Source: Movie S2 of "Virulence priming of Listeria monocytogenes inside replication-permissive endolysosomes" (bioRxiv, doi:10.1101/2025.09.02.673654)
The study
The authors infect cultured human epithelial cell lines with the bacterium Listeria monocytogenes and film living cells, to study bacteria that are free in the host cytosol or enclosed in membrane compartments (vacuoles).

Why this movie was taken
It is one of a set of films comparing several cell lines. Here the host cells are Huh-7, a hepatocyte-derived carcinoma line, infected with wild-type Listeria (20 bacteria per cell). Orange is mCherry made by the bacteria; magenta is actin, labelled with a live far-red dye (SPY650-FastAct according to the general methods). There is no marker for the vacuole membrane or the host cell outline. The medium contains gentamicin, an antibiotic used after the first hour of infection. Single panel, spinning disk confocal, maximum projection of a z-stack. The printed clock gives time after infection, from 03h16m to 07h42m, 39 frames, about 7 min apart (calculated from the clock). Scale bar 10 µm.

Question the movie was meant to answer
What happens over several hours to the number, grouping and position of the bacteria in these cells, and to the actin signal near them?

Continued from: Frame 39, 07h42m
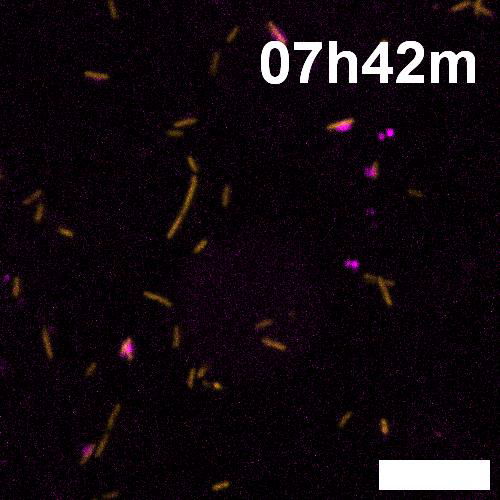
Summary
*Listeria* must leave its membrane compartment before ActA can recruit host Arp2/3 and build actin. Bacteria in these Huh-7 cells start in two states at 3h16m: mostly single rods, some beside actin, and one tightly packed group near the presumed nucleus. The group moves as a unit, rounds up and widens to about 3 µm by 4h47m without an actin coat, while its total mCherry rises nearly threefold, as bacteria replicating in a vacuole would. By 4h54m about a dozen rods burst out, probably because the vacuole ruptures, and a faint actin haze covers the central ones before fading. They scatter by 5h29m without actin clouds; one rod in their area gains actin at 5h36m to 5h43m. Elsewhere a minority of bacteria carry actin clouds, gain and lose them, and rarely convert them into propulsion. The best comet forms around 7h00m, extends by 7h07m and collapses by 7h42m. Host cytoplasm or cell movement probably carries most bacteria, especially from 6h18m. They end scattered, and no compact group re-forms.

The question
The movie answers partly. Grouping is clearest: one compact group persists until 4h47m, opens at 4h54m and disperses by 5h29m, leaving singles and loose pairs to 7h42m. Position changes from packed beside or over the nucleus to scattered around it. Number is less certain: about a dozen visible rods plus the group at 3h16m become roughly 30 at 5h01m and about 40 at 5h43m, then stay near 40 at 6h32m and 7h42m. Brief peaks, as at 5h08m and 7h35m, are too fast for division and may include moving bacteria captured more than once. Release, division and field-edge traffic cannot be separated. Actin stays off the group and appears on a changing minority of single rods. That the group was vacuolar is inferred, since no membrane marker is present, and only one release is seen. The inference fits earlier work, where *Listeria* replicates in long-lived epithelial vacuoles with a doubling time near 100 minutes (PMC7580998), and the study's LoVo film, where galectin-3 floods similar groups as they burst.

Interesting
1. Released bacteria gain only a brief, faint actin haze, and the first actin-positive rod recognised in their area appears about 40 minutes later. In the study's LoVo film, actin covers many released bacteria within minutes. Scarce ActA is an unlikely cause, because the LoVo work finds ActA already made inside such vacuoles. Membrane remnants, unstable actin assembly or a difference between host cells are possible. Confidence is moderate for weak early recruitment and low for the delay, because released rods cannot be followed securely and some that gain actin left of the nucleus from 5h08m could be theirs. Test: film an ActA reporter with galectin-3 in Huh-7, tracking rods every few seconds.

2. One bacterium probably elongates from about 3.6 µm at 6h04m to about 6 µm at 7h42m without separating, and a second from about 3.7 µm at 6h46m to 4.5 µm at 7h35m. Growth thus seems to continue while division lags, perhaps through stress or gentamicin entering the host. Confidence is moderate for elongation, since identity and tilt are uncertain, and low for cause. Test: label FtsZ and membranes, and vary gentamicin.

3. Bright actin spots without visible bacteria appear from about 7h14m, after weaker ones at 5h57m and 6h11m. One probably persists from 7h21m to 7h42m with steady brightness while moving. They could be actin shed by bacteria, host structures, or actin around bacteria that have lost mCherry. Similar spots accumulate late in the study's infected HCT-116 cells. Confidence is high that they exist and low for origin. Test: stain bacterial surface antigen and Arp2/3, and compare uninfected cells and an *actA* mutant.

